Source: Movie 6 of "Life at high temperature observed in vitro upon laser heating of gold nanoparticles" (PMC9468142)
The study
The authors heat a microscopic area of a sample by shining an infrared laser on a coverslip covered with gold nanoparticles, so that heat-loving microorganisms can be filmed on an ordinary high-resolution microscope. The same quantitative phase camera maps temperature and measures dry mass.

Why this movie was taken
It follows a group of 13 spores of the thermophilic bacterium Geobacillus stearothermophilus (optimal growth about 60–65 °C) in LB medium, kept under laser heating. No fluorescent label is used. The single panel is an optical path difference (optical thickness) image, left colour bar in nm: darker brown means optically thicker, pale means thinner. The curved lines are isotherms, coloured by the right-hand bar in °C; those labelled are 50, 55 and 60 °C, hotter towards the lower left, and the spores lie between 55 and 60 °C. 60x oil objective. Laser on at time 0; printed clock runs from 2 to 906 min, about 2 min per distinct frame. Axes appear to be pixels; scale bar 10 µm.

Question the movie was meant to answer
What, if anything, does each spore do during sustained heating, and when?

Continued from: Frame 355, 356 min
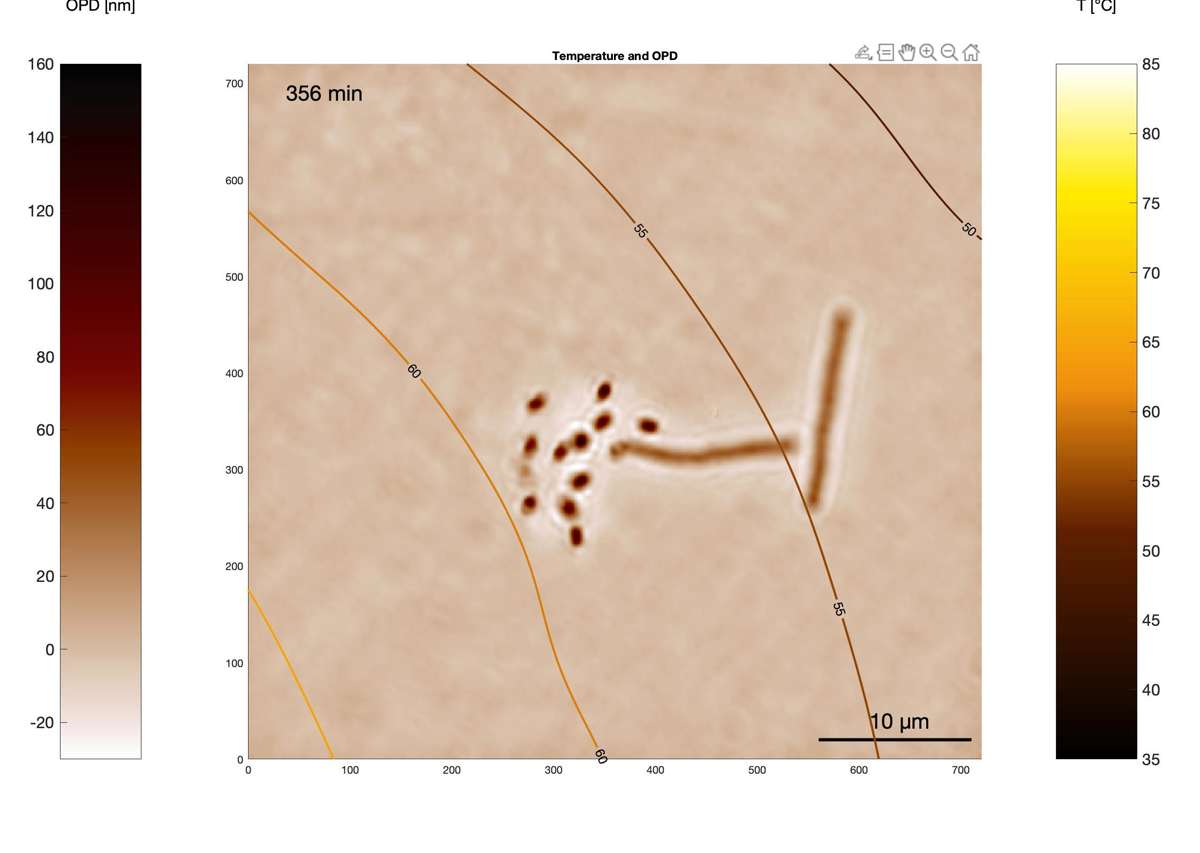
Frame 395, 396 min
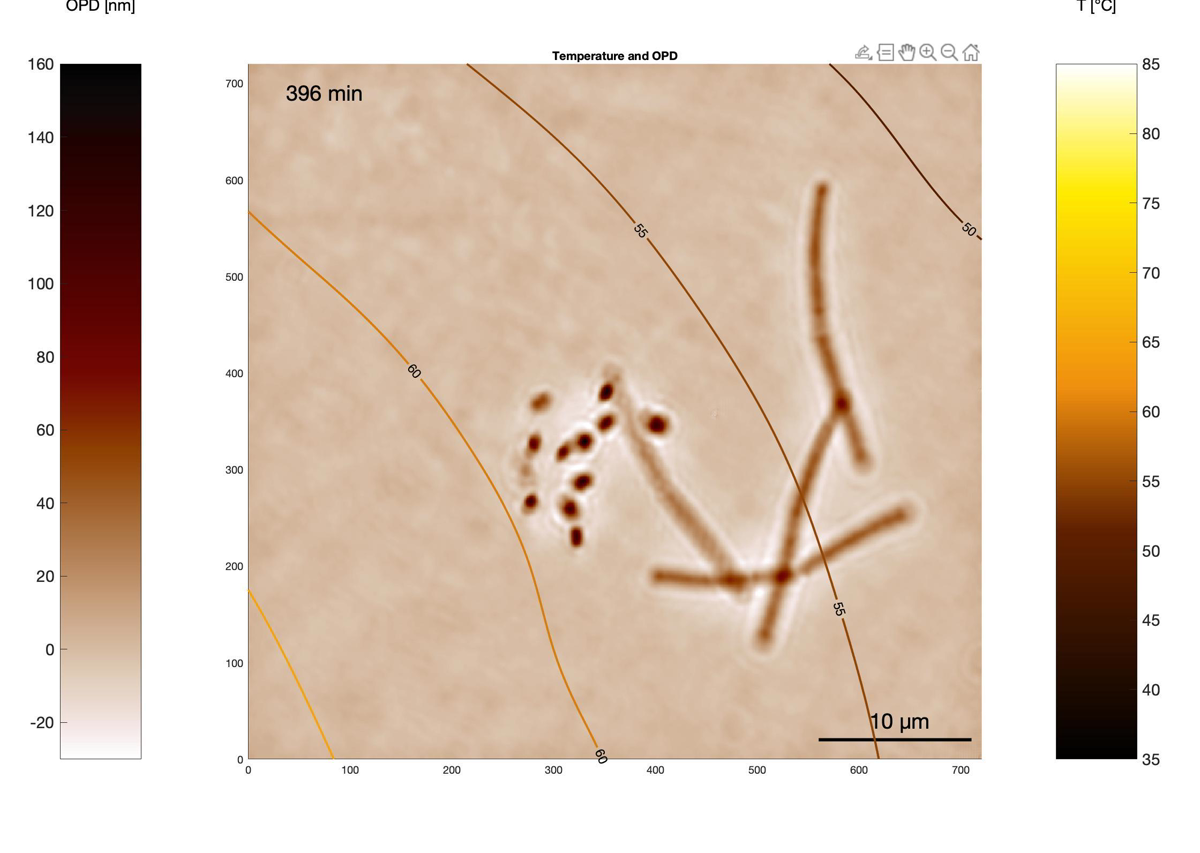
The second lineage has completed another round of separation, turning two bodies into four rods of about 16–19 µm. Total length rose from about 25 to 70 µm in 40 min, a doubling every 25–28 min, so growth is close to its earlier pace. The rod beside the spores hinged near its middle and parted by 382 min. Its sister kinked at 376 min and had split by about 390 min. New mid-length bends suggest the next septa. Daughters now slide across one another, and the thick spots at their crossings are overlaps, not endospores.

At 366–374 min the spore group was skewed toward the hotter side while the outer rod barely shifted sideways, then recovered by 376 min as the hinge folded. The elongating rod probably pushed a loosely tethered cluster, which partly revives the idea of growth levering it.

A third spore, at the hotter edge, has probably germinated. Its peak optical thickness fell by about 40% between 374 and 382 min, mostly by 378 min, and has stayed low for nearly 20 min while its neighbours returned to their earlier values when the group swung back. A lasting step confined to one spore fits core hydration better than tilt, though the swing makes this less certain. No spore besides the two founders has grown out yet. The one on the cooler side looks rounder and thicker, probably through tilt, focus or overlap.

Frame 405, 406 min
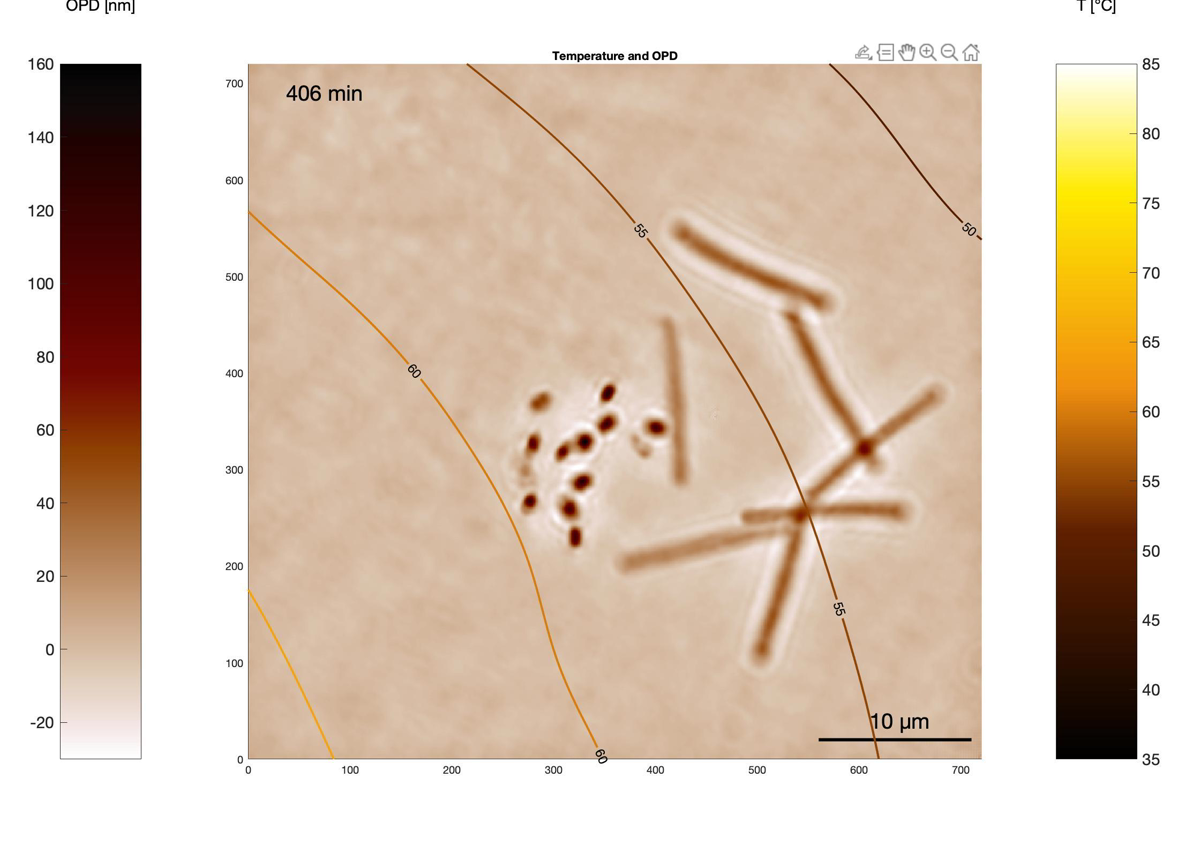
The second lineage has gone through another near-synchronous round of separation, going from four bodies towards eight. The rod beside the spores lengthened from about 17 to 22 µm, bent at its middle by 402 min and had parted by 406 min into two rods of about 11 µm. The farthest rod kinked and split by 402 min, and another now has a sharp mid-length bend, though a crossing cell hides whether it has parted. The fourth had hinged by 398 min, but only one half remains identifiable afterwards; its sister probably left the field. This synchrony fits sisters sharing a recent ancestor and growth rate, about one doubling per 25–30 min.

Where the rod swung away, a faint crumpled remnant appears, probably the empty coat of the spore that founded this lineage.

Eleven spores show no outgrowth. The cooler-side one is a compact oval again, so its rounding at 396 min was probably tilt or focus. The hotter-edge one has stayed thin since about 378 min beside dense neighbours and has begun to regain mass, which favours hydration and restarting metabolism over tilt.

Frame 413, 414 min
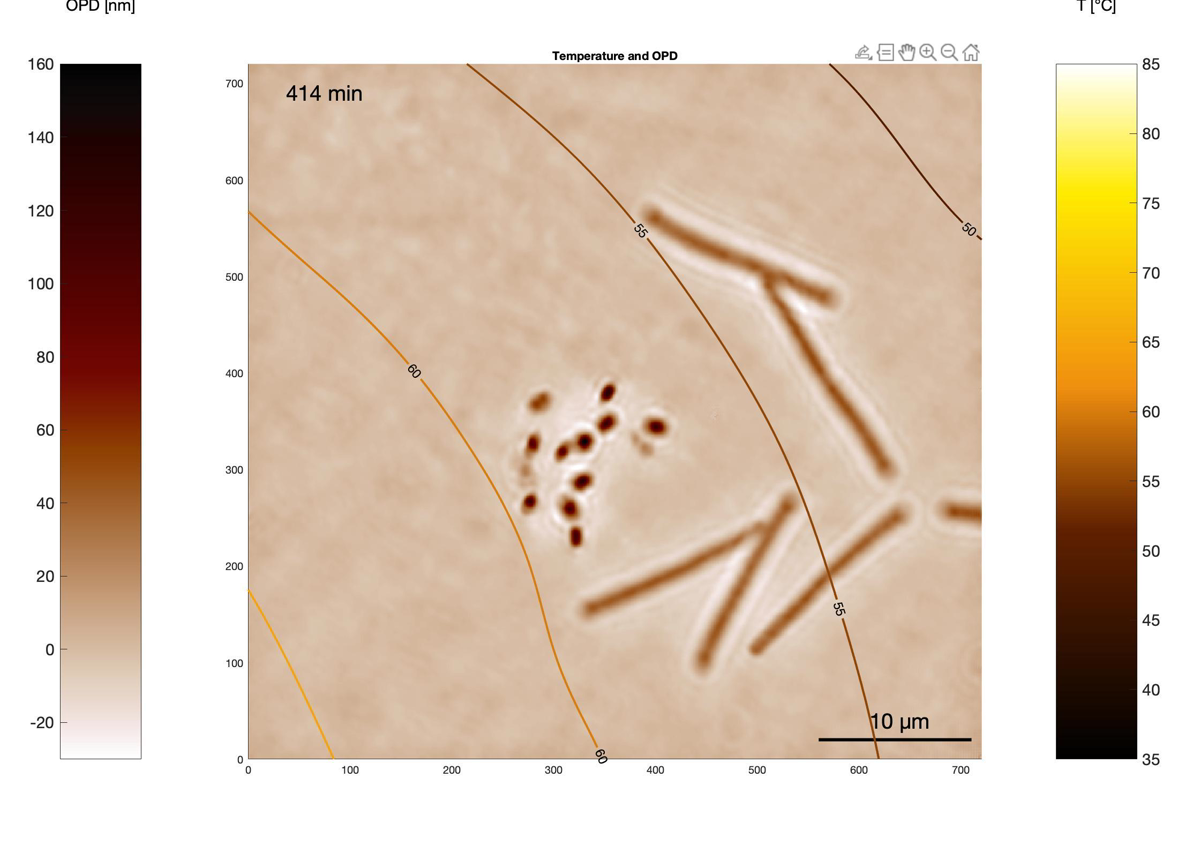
The second lineage is between separations: its rods are elongating and scattering rather than dividing visibly. The two rods that can be followed on the outer side grew from about 11 to 13.5 µm and from 12 to about 15 µm, near the earlier doubling of 22–28 min. The longer one now bends slightly at mid-length, perhaps over the next septum. Seven rods were identifiable at 406 and 410 min. At 414 min there are six, one of them leaving the field, so the drop reflects dispersal rather than death. The rod beside the spores had moved off by 410 min. Rods turn and shift in different directions, so diffusion or swimming fits better than uniform flow.

The crumpled remnant stayed put when that rod left, supporting an abandoned coat. A second faint husk at the hotter edge may be the first founder's.

Eleven spores show no outgrowth. The pale one has stayed thin for over 35 min while its neighbours stay dense, as expected of a hydrated core.

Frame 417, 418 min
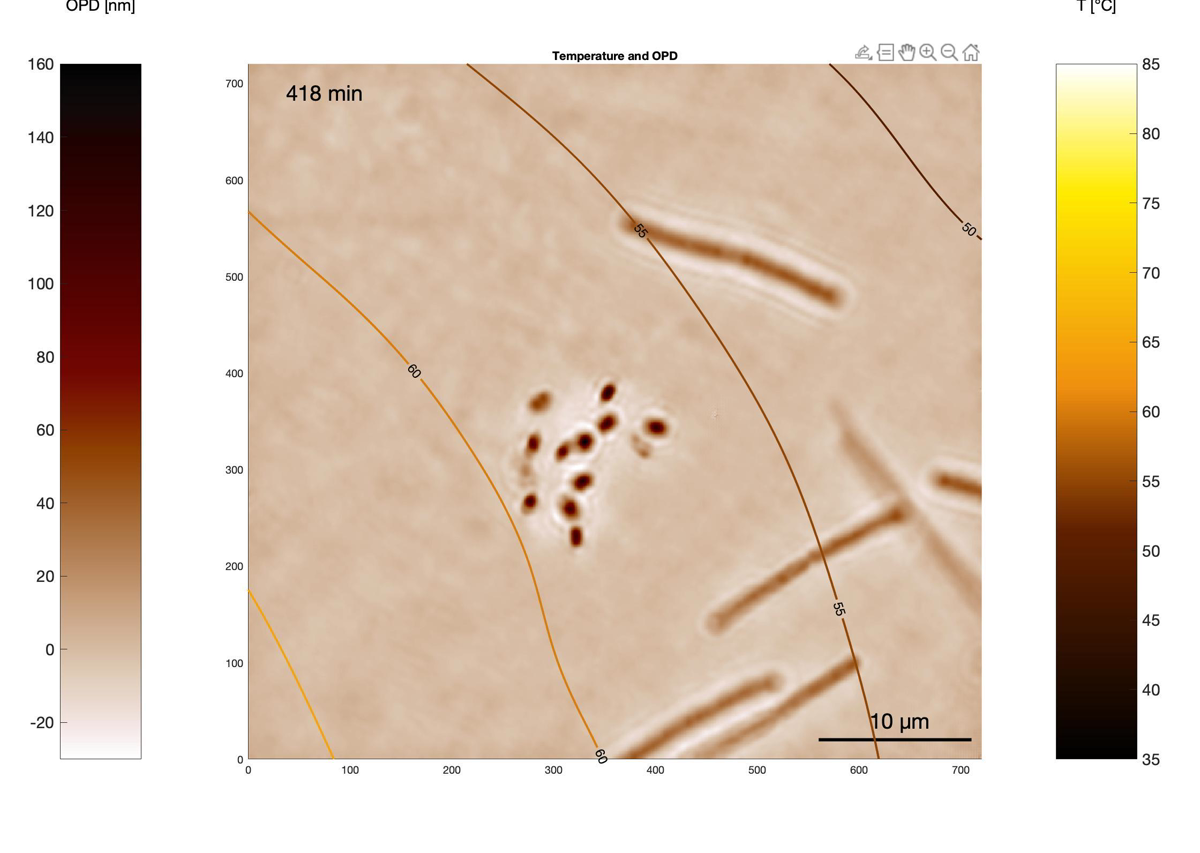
The second lineage is still elongating while its daughters move freely, with no new separation. The outermost rod lengthened from about 13.5 to 15 µm, and the rod crossing the 55 °C isotherm from about 13 to 14.3 µm. Over only 4 min this is compatible with the earlier doubling of about 25–30 min. Each kept its cooler-side pole nearly in place while the rest extended or swung, so some poles may be weakly stuck to the glass.

Its sister between them moved sharply by 416 min, leaving a pale, forked image. The faint streak at 418 min is probably the same cell. This thinning most likely reflects movement during image averaging, perhaps with lifting out of focus, rather than lysis. Two other rods slid together toward the field edge, so local flow may add to diffusion or swimming.

Eleven spores show no outgrowth. The pale one remains thin, still compatible with hydration, and both husks stayed put.

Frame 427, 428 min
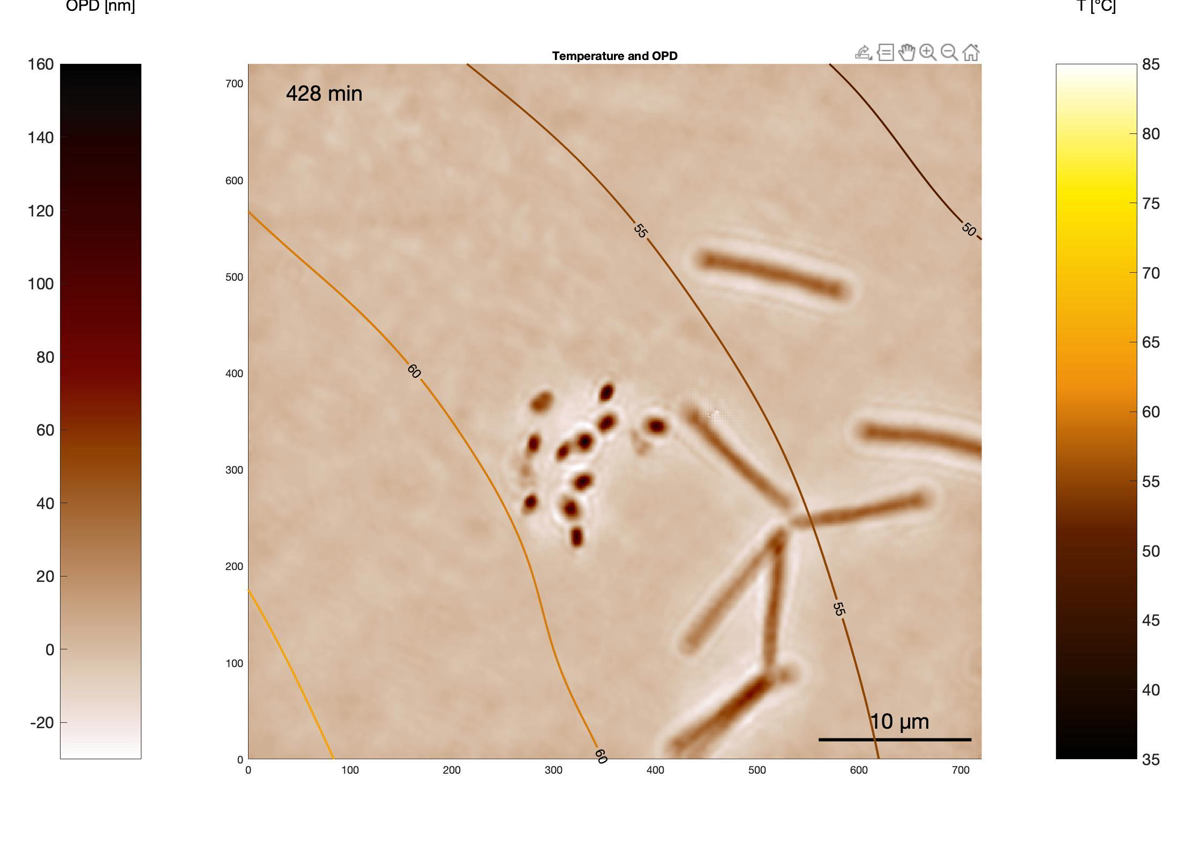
The second lineage has gone through another near-synchronous round of separation. Two rods that can be followed each grew from about 14.5 to 16.5 µm by 422 min, compatible with the earlier 25–30 min doubling, and developed thin mid-length notches, probably completed septa. The outer rod had parted by 426 min into halves of about 8.5 µm. The other hinged and has now opened into two rods of 8.5–10 µm. A third, nearer the field edge, bent sharply, but an overlap hides whether it has parted.

Separation came about 20 min after the last round and at a shorter length than the earlier 19–22 µm. The cells are therefore probably resolving septa formed earlier, leaving fewer cells per chain, rather than growing faster.

The rod now beside the cooler-side spore is probably the displaced outer daughter; at nearly 9 µm and appearing within 2 min, it cannot be new outgrowth. Ten spores remain compact and dense. The pale one is still thin but slowly broadening and gaining mass, as a germinated cell would before it emerges.

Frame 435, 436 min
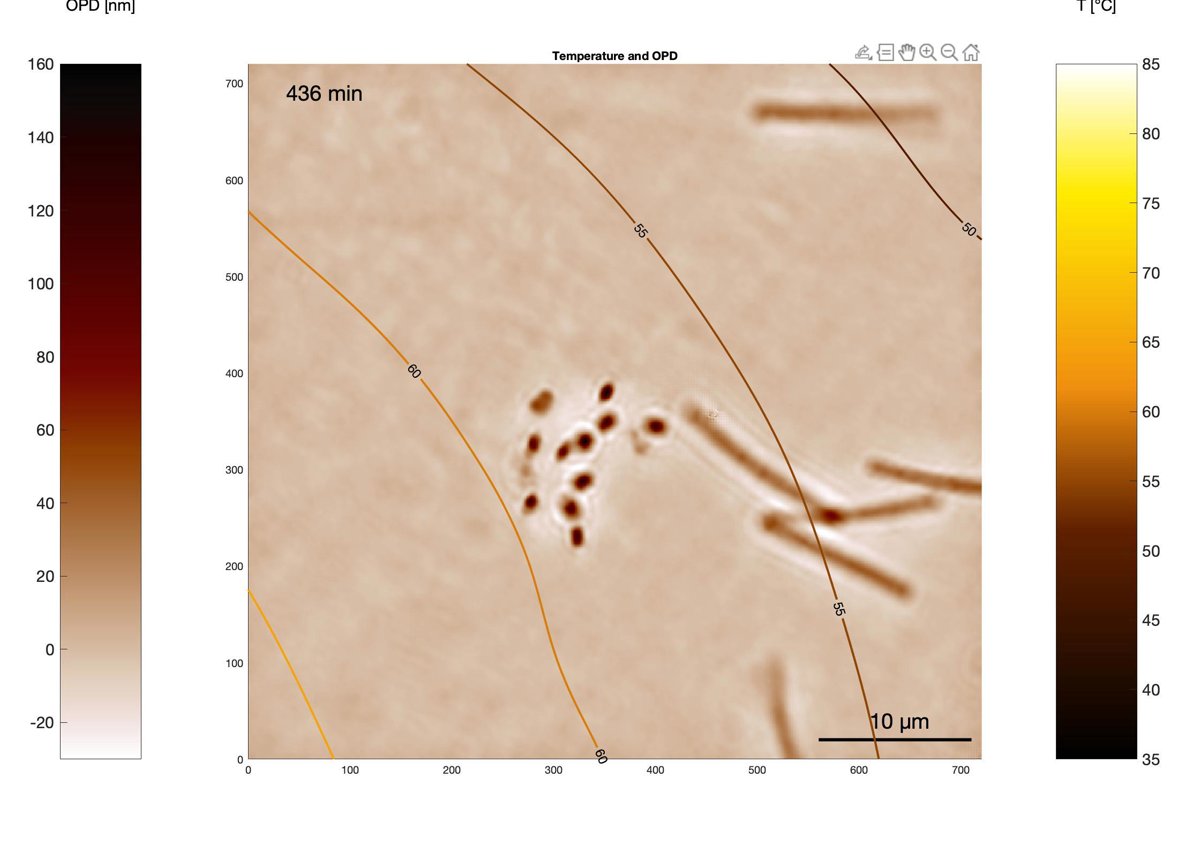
The second lineage is in an elongation phase after its last round of separation. The rod beside the cooler-side spore lengthened steadily from about 9 to 11.7 µm in 8 min, a doubling in roughly 20–25 min, so growth has not slowed. Its spore-side pole stayed in place while the rest swung, consistent with one sticky pole. The free outer rod grew from about 10 to 11 µm by 434 min with no clear new split.

The two hinged sisters stayed pole to pole while one swung away by 430 min. One is no longer distinguishable by 434 min, so their last wall link probably broke, though overlap could hide it. Other rods slid out of the field, so falling numbers reflect dispersal. The outer rod barely moved for 6 min, then shifted about 12 µm within 2 min, probably after detaching from the glass; diffusion alone could carry it that far. Its faded end suggests tilt, not lysis.

Ten spores remain compact and dense. The pale one has broadened further without yet showing a rod, so the new cell is probably swelling inside or just splitting its coat.

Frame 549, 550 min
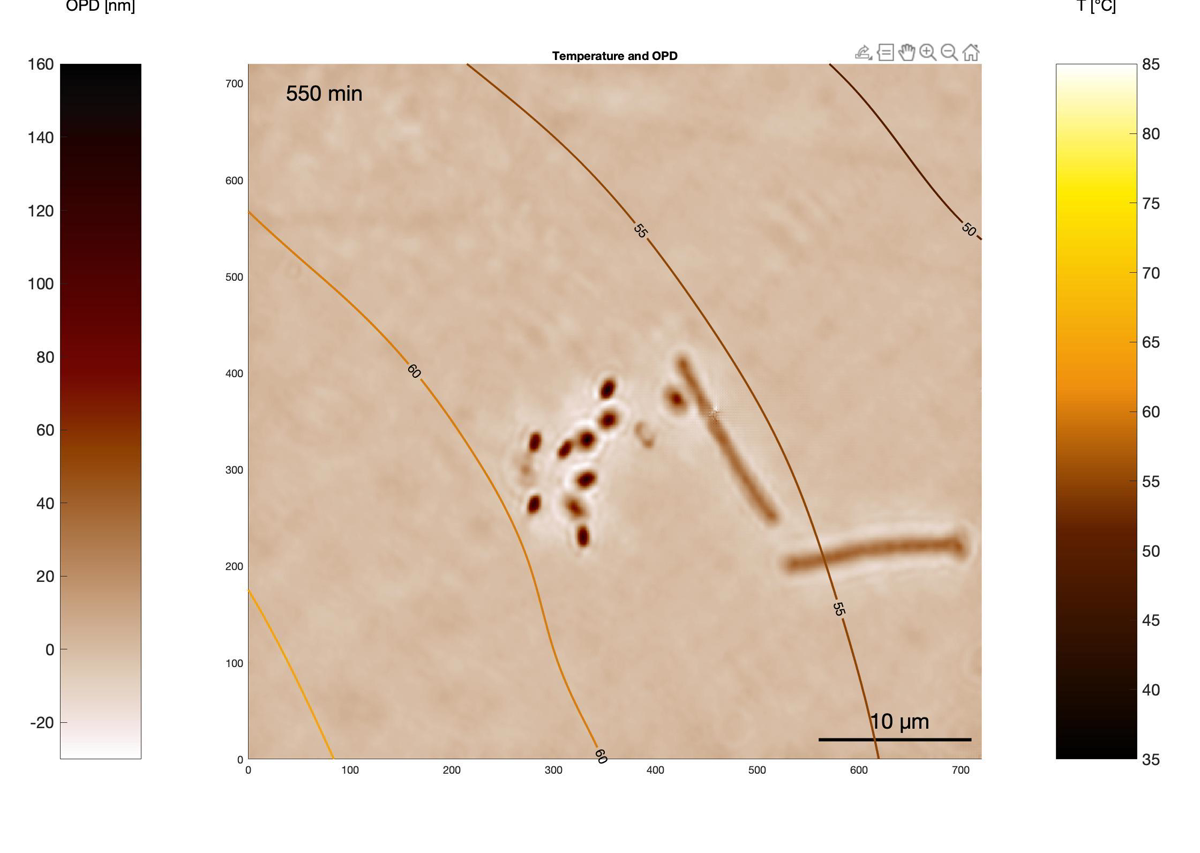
The pale spore at the hotter edge has founded a third lineage, and two more spores have germinated. The third founder's outline was uneven by about 450 min and it was a curved, thin outgrowth by 456–462 min, about 80 min after its core hydrated at about 376 min. Its mass had been rising through that time, so the delay was a slow restart rather than inactivity.

It left its site at 492–494 min as a free rod of about 5.5 µm and settled on the cooler side by 500 min, still carrying a dense, flared pole that is probably its coat. It grew smoothly to about 9 µm at 512 min, 15 µm at 530 min and, after parting by 548 min, two rods totalling about 26 µm. It doubles every 25 min or so, like the earlier lineages, so the founders differ mainly in lag.

A spore within the cluster lost about a third of its peak optical thickness between 494 and 502 min, mostly in the first 4 min. The cooler-side spore lost nearly as much between 510 and 514 min. Neither recovered while their neighbours stayed constant, so both have probably hydrated. The first is slowly regaining mass; the cooler-side one is not, and it has just been displaced next to the new rod, perhaps pushed. Eight spores remain dense. The second lineage's rods had left view by 468 min.

